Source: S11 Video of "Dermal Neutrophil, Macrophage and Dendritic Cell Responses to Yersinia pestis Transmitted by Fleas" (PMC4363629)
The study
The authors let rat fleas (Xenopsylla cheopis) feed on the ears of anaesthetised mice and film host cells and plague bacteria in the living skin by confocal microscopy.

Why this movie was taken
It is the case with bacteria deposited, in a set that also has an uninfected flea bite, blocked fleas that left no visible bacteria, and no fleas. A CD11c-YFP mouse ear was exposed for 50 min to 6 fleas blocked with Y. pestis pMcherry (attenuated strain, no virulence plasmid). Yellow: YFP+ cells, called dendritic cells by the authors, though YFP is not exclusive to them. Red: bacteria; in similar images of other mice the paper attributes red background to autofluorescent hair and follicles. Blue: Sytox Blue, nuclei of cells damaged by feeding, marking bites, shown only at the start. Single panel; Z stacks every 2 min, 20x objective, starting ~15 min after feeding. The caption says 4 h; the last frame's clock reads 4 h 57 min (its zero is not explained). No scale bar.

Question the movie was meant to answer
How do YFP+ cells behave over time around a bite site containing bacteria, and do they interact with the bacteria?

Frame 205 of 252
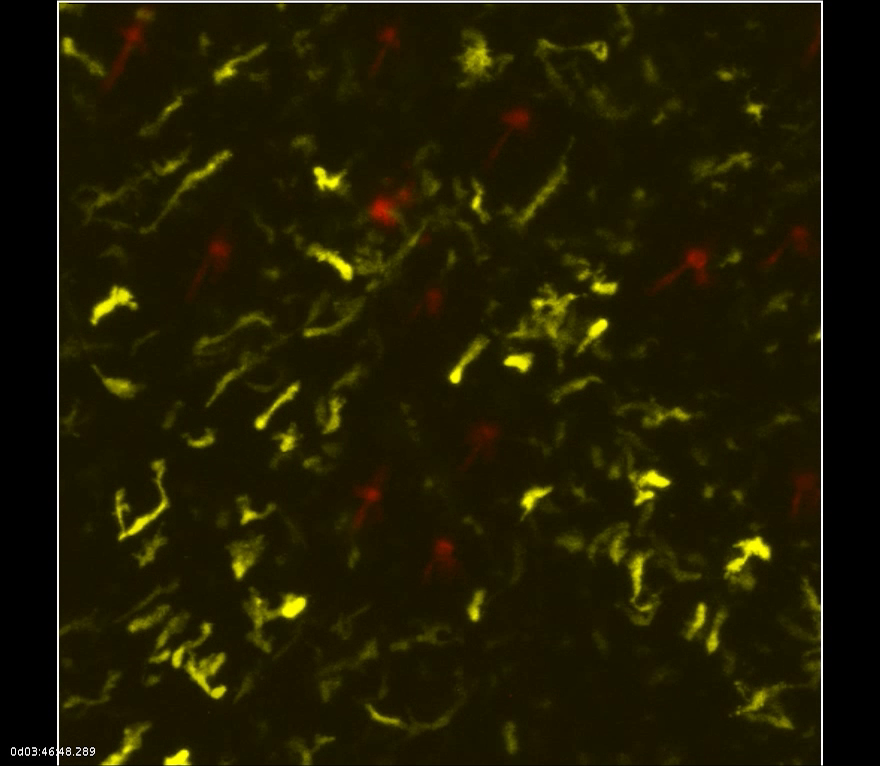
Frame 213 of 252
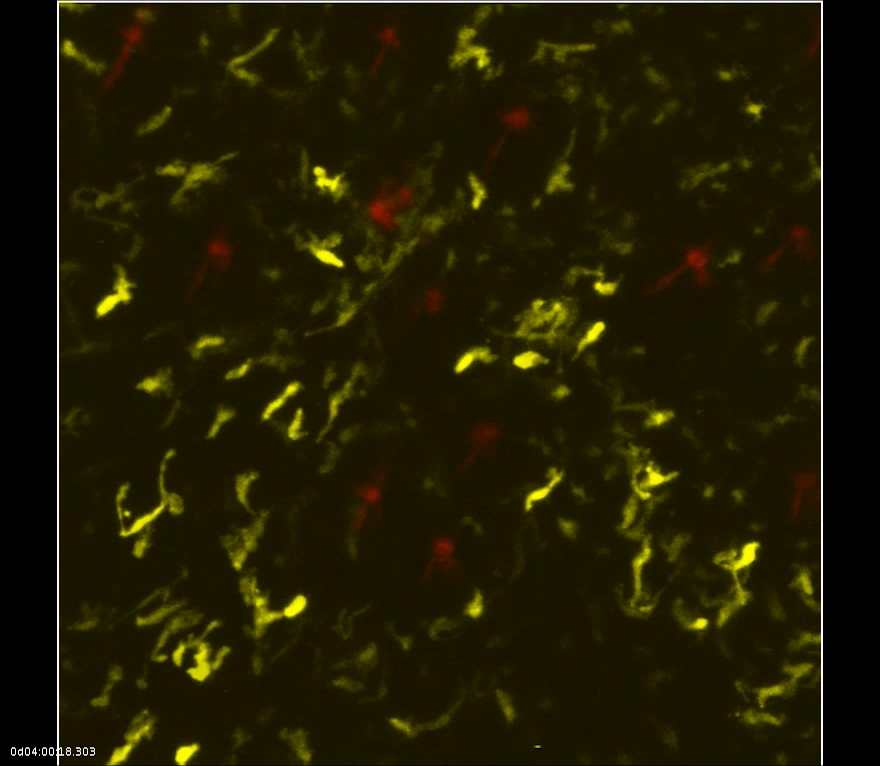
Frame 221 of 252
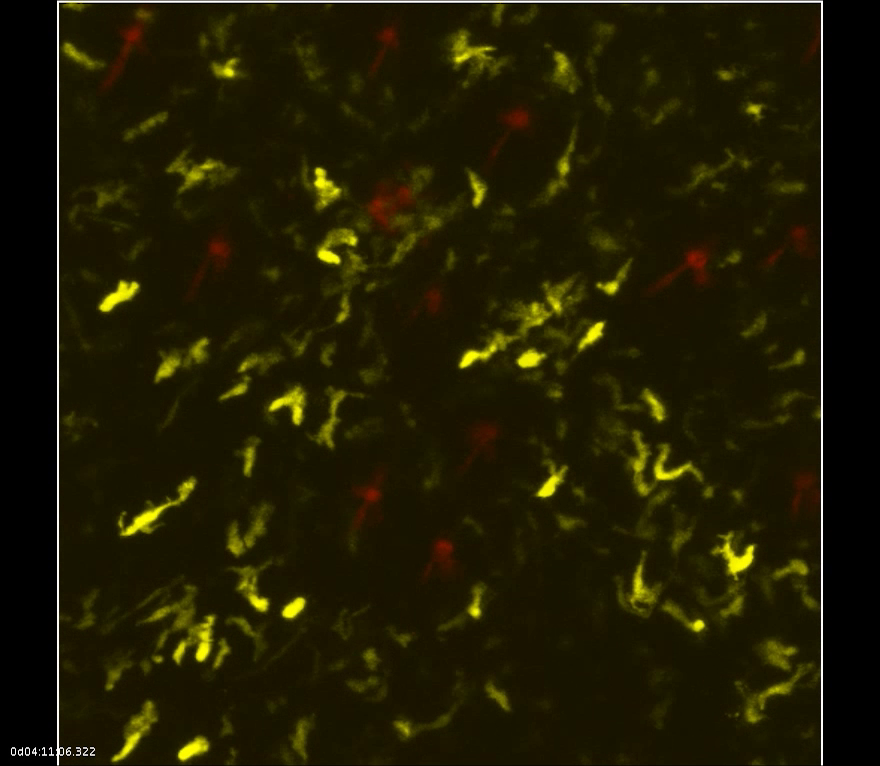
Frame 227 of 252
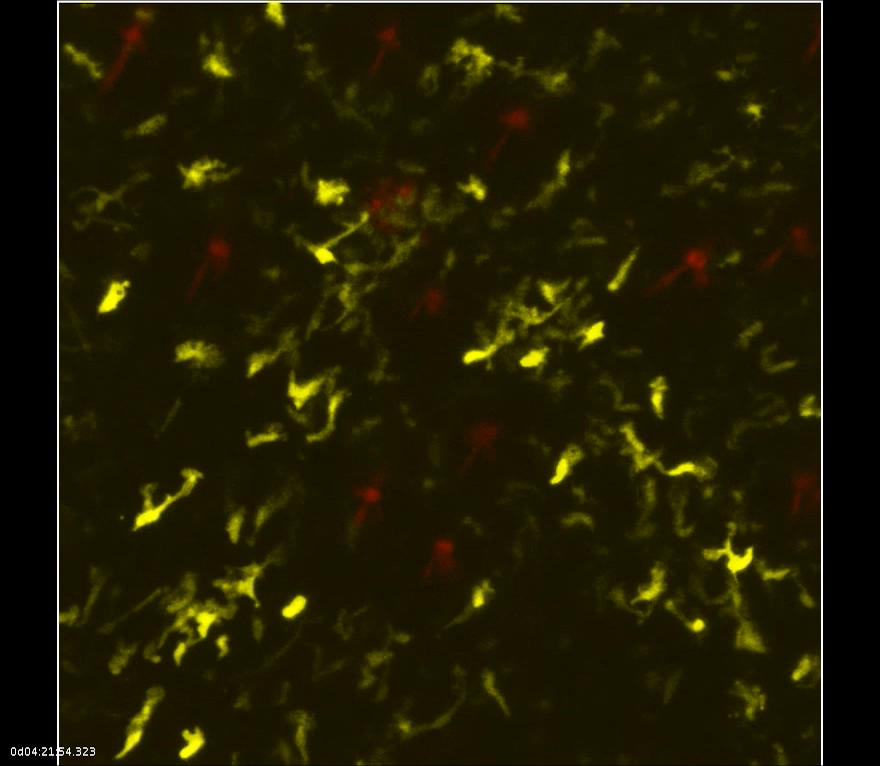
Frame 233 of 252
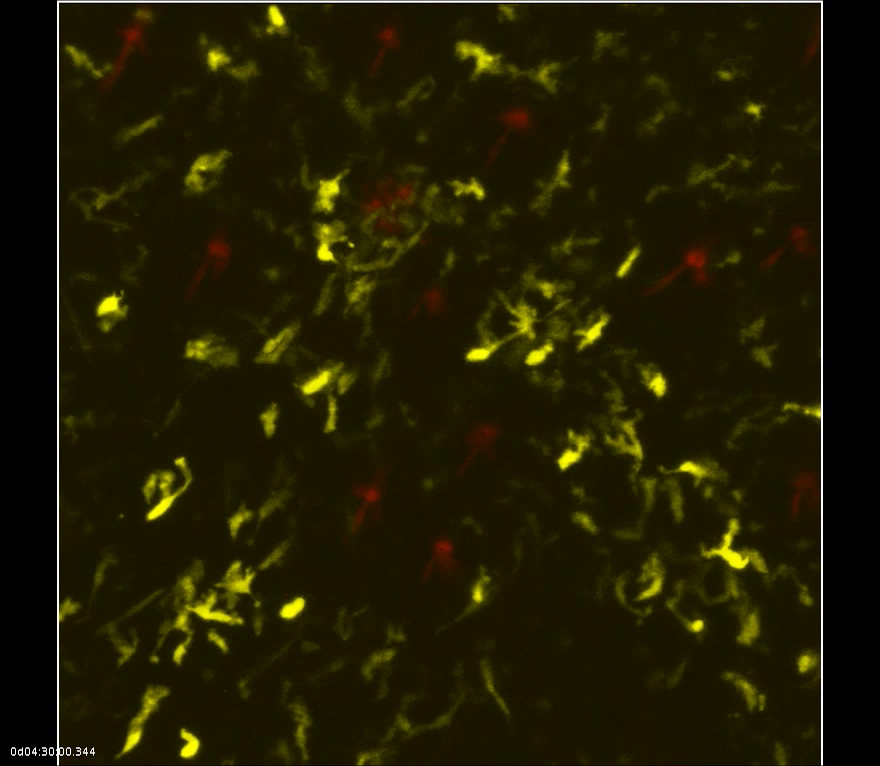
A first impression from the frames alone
The mass loses mCherry signal selectively and turns patchy after a YFP+ cell had overlain it. In the frames the mass keeps a bright core for over three hours, then becomes lobed, dim and scattered in place while nearby follicles stay steady. My earlier measurement gave a peak loss of about two thirds in the last hour, with follicles nearly unchanged. Bleaching alone should dim both. The loss starts shortly after a dim YFP+ cell lay over the core (about frames 165 to 201), and the outline spreads rather than shrinking. Inference: a deposit being loosened, killed or removed, perhaps by unlabelled neutrophils, since no mCherry signal is seen inside a YFP+ cell. A local depth change remains possible, as does the mass not being bacteria.

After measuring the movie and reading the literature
Red clump at flea bite fades into patches
In one mouse, one compact red clump beside a plague-flea bite, probably bacteria, kept its form for more than three hours and then within about half an hour turned into dim patches and went on to lose roughly half its light, while ten nearby hair follicles hardly changed; why is untested.

First, what could not be tested: no Z stacks, no neutrophil label, no viability signal, and only one mass. The comparison that could be made came out against generality: in 0 of 2 other movies with bacteria does red fall faster than follicles.

Blocked fleas regurgitate plague bacteria into skin. Here one red mass beside the upper Sytox-marked bite is far brighter than the follicles, and Fig 6A presents this field as the case with transmission. That it is bacterial is likely but unproven: its colour does not differ measurably from follicles.

The observation holds for this mass. After alignment on follicles, its peak falls to about a third and its total to about half of mid-movie values, while 10 of 10 follicles stay within 82-109%. Crediting all overlapping yellow to red, the total still ends at 0.53 and the original core at 0.08; nine follicles average 0.95-0.96. The main core fall takes about 35 minutes. The core dims first while a neighbouring lobe brightens; then the total drops. By eye, separate lobes remain, but fine texture shows no net rise and the area later shrinks. The mass also dimmed earlier, together with follicles, and its core was clipped at the start, so its early stability is partly saturation.

The cause is inferred. My best guess, a little under even odds, is that arriving phagocytes pulled the deposit apart. YFP+ cells gather round it late, and neutrophils gather at bacteria over the same hours in S5-S7. S6 looks similar by eye, with its brightest area shrinking, yet its red peaks do not multiply (34 to 26). In S3, a compact red body without transmission keeps its form. The same strain is mostly killed inside human neutrophils in vitro, but fluorescence is not viability, and the CFU table cannot be tied to this mouse.

The main rival, about one in three, is a local change of depth or optics: YFP contrast near the mass falls while distant tissue does not. A follicle about 100 pixels away stays bright and sharp, which argues against it without excluding it.

The earlier YFP+ overlay began gradually around frame 126. Overlap in a projection is not contact; 'after' is seen, 'because' is not. Red-YFP exclusion depended on the measure and was dropped.

The passages read do not mention this deposit's fate, although Fig 6A at 4 h shows the faded remnant. Phagocytes clearing biofilm clusters in skin is known for S. aureus. What is new is the timing of one unreplicated case.

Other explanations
1) Local depth or optical change (swelling, or a dense cell layer displacing or screening the mass), ~0.35. For: YFP contrast near the mass falls (0.75 at frame 200 to 0.54 at 250) while far tissue stays ~1.0, though crowding could also do this; a blurring mass would also lose peak before sum; non-repetition in S5/S6. Against: a follicle ~100 px away keeps sum 0.97 and sharpness 0.22 to 0.21; several lobes, not one blur; red stays measurable under dense neutrophils in S6. Not excluded. 2) Global bleaching or display change, <0.03 for the late phase (follicles steady), but it shares in the loss before frame 150. 3) Subtraction of overlapping yellow, <0.05 for the main effect: upper bound still 0.53, core 0.08. The red/YFP anticorrelation (-0.6) turns positive (+0.4 to +0.9) with total R and is not evidence; the blending test had 3 pixels. 4) Mass is not bacteria (follicle, debris, flea part), ~0.1: brightest red object, beside Sytox Blue, but its early tail runs along the hair direction and colour does not separate it from follicles (blue/red 0.04 versus 0.03-0.19). Ten follicles and the S3 body do not do this. 5) Loss of mCherry in place without break-up, ~0.1: does not explain the rising lobe.

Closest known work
Nearest opened: PMC13556241 (passages): S. aureus biofilm in mouse skin, PNAG matrix limits neutrophil entry and clearance; same idea, other organism, agar beads, 24 h to 7 d. PMC4363629 (source, opened): same movie, does not discuss the deposit's fate. PMC5552669 (passages): same group, human neutrophils in vitro kill most ingested KIM6+, ~15% survive; not an aggregate, not in vivo. PMC7717515 (passages): mCherry S. aureus biofilm beads in LysM-EGFP mouse ear; phagocyte motility, no aggregate break-up in what I read. PMC5702342 (passages): review. PMC7660907 (abstract only): sand-fly Leishmania in dermis. Shannon 2013 (needle inoculation) was not found by search and not opened. What is left as new: the timing of one flea-deposited mass losing form and light; its cause is not shown.

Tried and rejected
Blue/red hue as a test of mCherry versus autofluorescence: no separation. Red-YFP anticorrelation: sign depends on the measure. S6 as measured fragmentation: peak count falls 34 to 26. Fine texture of the mass: no net rise. Crosstalk check in S5: bright region sampled lay on a hair (R ~250), unusable; S6 gave R ~14-24. Static YFP cell sharpness: too noisy. A small red spot beside a YFP+ cell near (430,230), frames 54-106, looked adjacent, not inside; not pursued. S1, S2, S4, S8-S10 not opened.

